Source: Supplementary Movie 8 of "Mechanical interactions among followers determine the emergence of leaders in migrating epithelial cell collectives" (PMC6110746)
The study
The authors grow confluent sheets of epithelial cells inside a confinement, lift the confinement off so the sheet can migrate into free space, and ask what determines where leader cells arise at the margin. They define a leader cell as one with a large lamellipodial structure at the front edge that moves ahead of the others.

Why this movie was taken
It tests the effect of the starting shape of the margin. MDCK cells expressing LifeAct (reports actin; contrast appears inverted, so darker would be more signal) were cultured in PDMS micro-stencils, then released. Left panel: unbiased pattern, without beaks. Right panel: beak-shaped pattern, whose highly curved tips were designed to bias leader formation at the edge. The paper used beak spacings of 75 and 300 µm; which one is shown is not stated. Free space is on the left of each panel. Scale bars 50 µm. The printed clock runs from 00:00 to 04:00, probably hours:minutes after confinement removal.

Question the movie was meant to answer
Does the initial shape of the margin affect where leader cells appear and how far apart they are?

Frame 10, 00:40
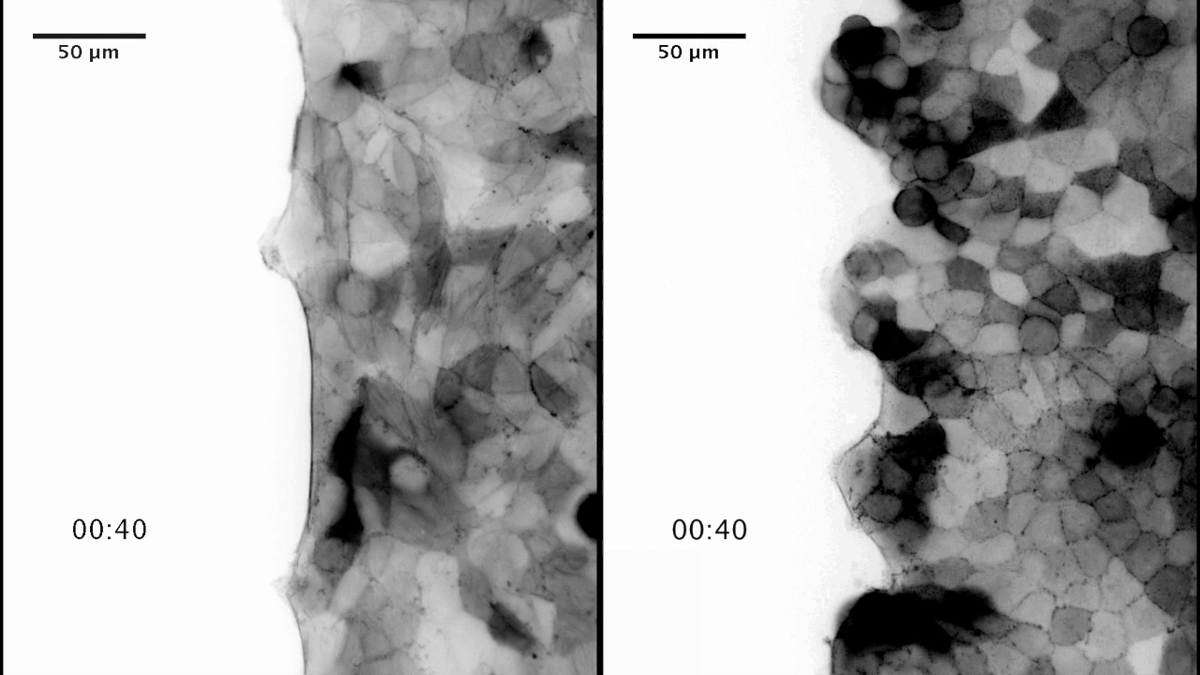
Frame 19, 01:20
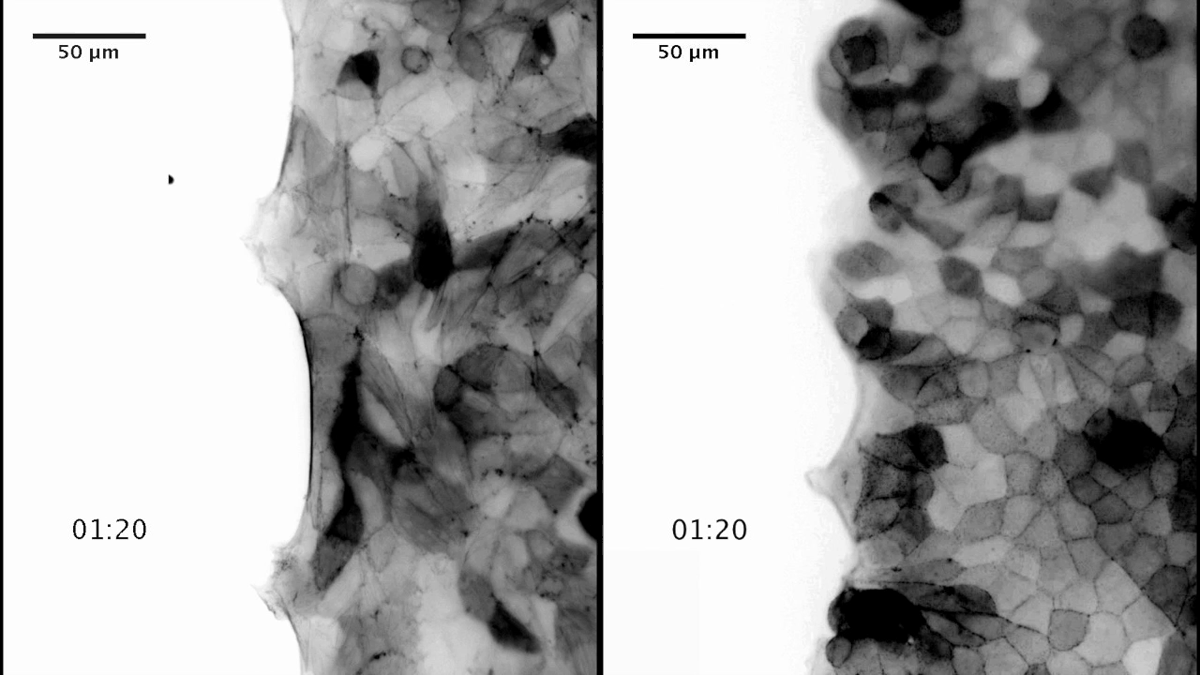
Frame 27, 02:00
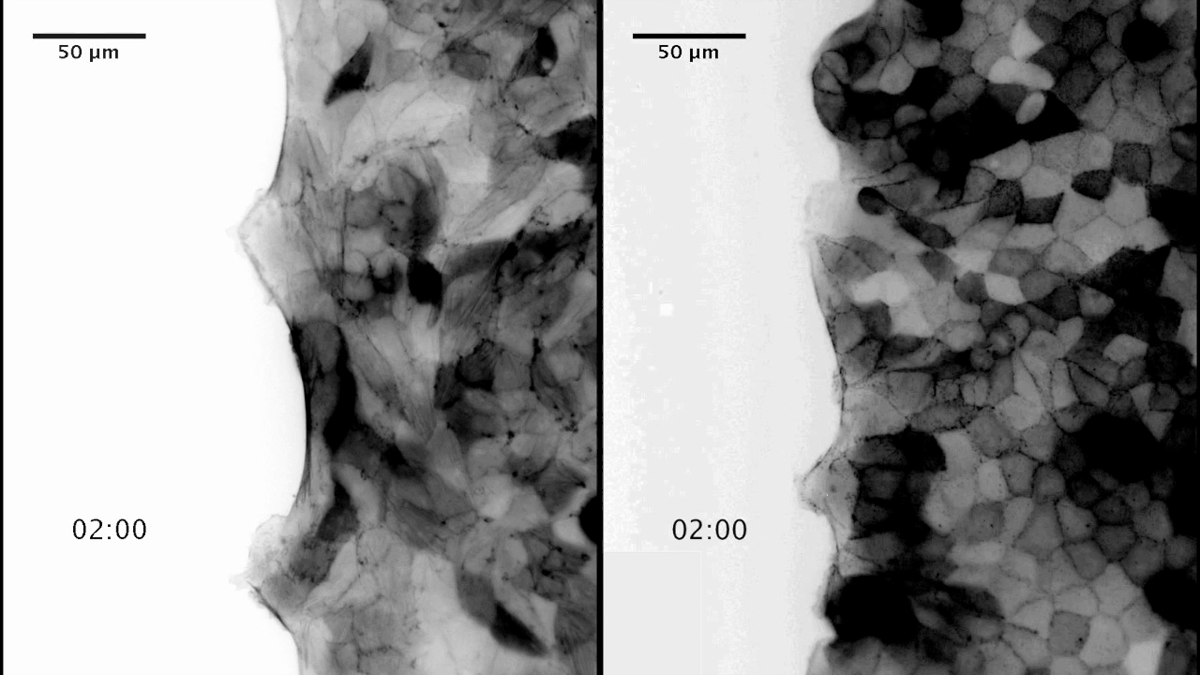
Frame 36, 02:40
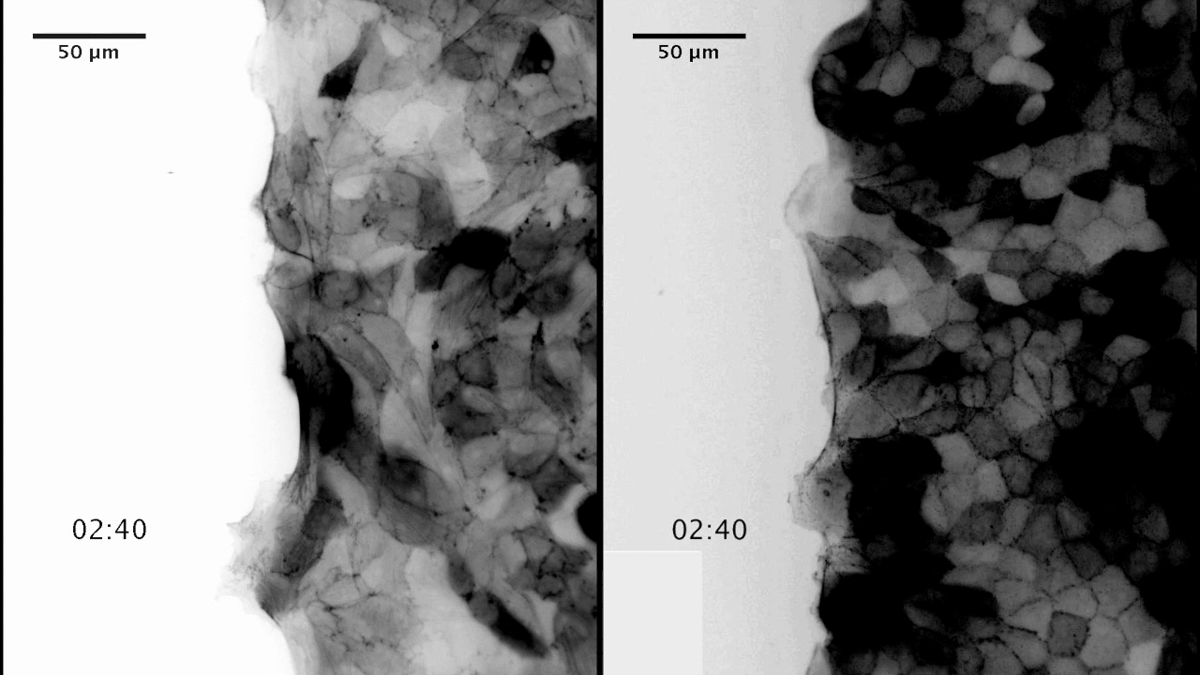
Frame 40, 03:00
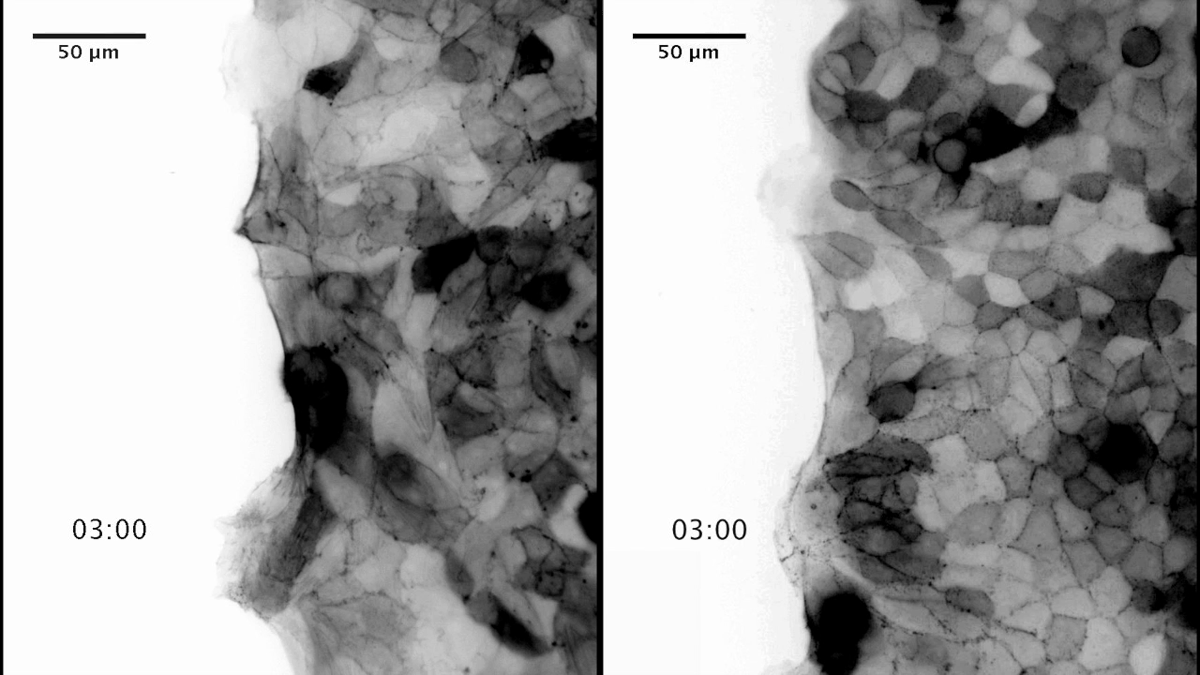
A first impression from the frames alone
An established leader collapses and a previously quiet stretch of margin takes over. Frames: the upper leader widens into a thin triangular lamellipodium by 02:00. By 02:20 it has pulled back to a scalloped edge, and from 02:20-02:40 cells farther up the margin push out a new pale lamellipodium that becomes a lasting leader. Inference: leader status is revocable and may depend on mechanical support from behind. The sequence is loss first, then replacement. This fits release of lateral inhibition, although both events fall within one or two 20-minute steps.

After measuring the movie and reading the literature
A leading cell collapses as another takes over
In one spreading sheet of kidney cells, one of two early leading cells pulled back between two consecutive images, and in the same later image a new protrusion about 60-75 micrometres along the edge was first seen, which became a lasting leader; whether the two are linked is untested.

What cannot be shown comes first. The proposed order, loss and then replacement, is not resolved, and the proposed causes, release of inhibition or loss of mechanical support, are untested. The 55 frames hold only 13 distinct images, there are no force data for this field, and there is one event.

What is seen is real. The unbiased sheet starts with two early leaders. The upper one spreads into a thin triangular lamellipodium that is furthest out at clock 02:00. In the next image, 02:20, its tip is 22-27 pixels back (roughly 8-12 µm), leaving a scalloped edge and a compact dark cell. Inner tissue shifts by at most 0.5 pixel along the migration axis, so this is not drift. Further up, the margin had advanced no faster than the quiet stretch between the leaders. At 02:20 it carries a new pale lamellipodium that leads for the rest of the movie. The lower leader advances throughout.

The geometry hints at a link: the new leader is about 60-75 µm from the old one, closer than the paper's usual spacing of 162 ± 30 µm, and the stretch next to the surviving leader stayed quiet. Other counts speak against it. Two of three leaders in this panel arose without any loss. In the right panel, and in Movies 1 and 11, new protrusions grow while an existing leader is still active. None of five other movies opened clearly shows a second loss with replacement, although that survey was coarse. Before collapse the tip had stalled at two of three thresholds but not at the third. The dark cell left behind holds twice the signal of the pale lamella, so it may not be the same cell; division or death is not excluded.

The paper uses this movie only for final spacing. Fig. 2e shows this very field with an arrow on the replacement leader and no trace of the earlier one. Its 120 min panel looks like the end of the movie, so the time base is uncertain about twofold. The movie's bar gives 90 µm for beaks labelled 75 µm, so lengths are uncertain by about 20%. The authors report stretch-induced leaders retracting after about 60 min, the nearest known result; leader turnover is known elsewhere.

What is left is one spontaneous example in an unstretched kidney cell sheet, useful mainly as a caution that endpoint spacing counts can miss lost leaders. The test is 1-2 minute imaging with traction maps, and leader ablation.

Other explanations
1. Release of lateral or mechanical inhibition by the lost leader: about 15%. For: the new site is 61-74 µm from the old leader, inside the reported spacing (162 ± 30 µm), and began only in the collapse step; the middle stretch, flanked by the surviving leader, stayed quiet. Against: order unresolved; 2 of 3 leaders in this panel arose without any loss; in the right panel a pale lamellipodium grows from about 02:00 while the lower leader persists; new protrusions start while an existing leader is still active in Movie 11 (right edge, 00:50) and Movie 1 (upper flank, about 210-260 min). These meet, in part, the first reader's own condition for refutation.

2. Reverse direction: pull from the new site or along the margin dragged the old leader back: about 10%. The paper suggests pull from existing leaders for retraction of induced ones. Same timing as rival 1; not excluded.

3. The leader was rounding for division, or dying: about 15%. For: a compact dark cell (about 48 px wide) at the collapsed edge at 02:20, smaller cells with crisp actin borders at 02:40-03:00, a small round dark cell at 03:20. Against: at 02:20 it is polygonal with a straight free edge. Its signal (527k, possibly including overlap) is twice that of the pale lamella (254k), so it may not even be the same cell.

4. Artefact (drift, splice, display): about 3%. Inner tissue is registered, and contrast jumps at 02:00-02:40 affect the right panel, not the left.

Remaining about 2%: unlisted causes.

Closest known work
Nearest opened: PMC6110746 (source). Same system, the idea that an existing leader prevents others nearby, and retraction of stretch-induced leaders after about 60 min. Left as new: one spontaneous loss without imposed stretch, with a nearby site appearing in the same image. No mechanism is new.

PMC5664975 (review, opened by keyword): leader number in epithelial sheets regulated by Notch lateral inhibition and mechanical coupling; a follower occasionally takes the lead in Drosophila border cells for unknown reasons; front positions are transient in some neural crest. Same: leadership is revocable. Differs: the turnover examples are other systems.

PMC4380165 (Riahi 2015, Notch1-Dll4 and mechanical force; NOT opened, seen only as reference 25 of that review): may already contain the release-of-inhibition result; unchecked, so novelty of that reading is not claimed.

PMC4654812 (tip cell overtaking in angiogenesis models; abstract opening only): endothelial cells compete for the tip. Same in kind, different tissue.

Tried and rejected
Drift, splicing or contrast change as cause of the retraction (rejected). Edge kymographs of scratch Movies 2 and 3 to count leader retractions: tracking broke in Movie 3 and sampling was coarse in Movie 2, so not used as a negative. Integrated intensity to follow the collapsing cell: went against simple contraction of the same cell (signal doubled), but overlap and display scaling confound it. A first scale-bar measurement failed, redone in a check. Seven literature searches found no paper on spontaneous leader replacement in MDCK margins; they cover titles and abstracts only.

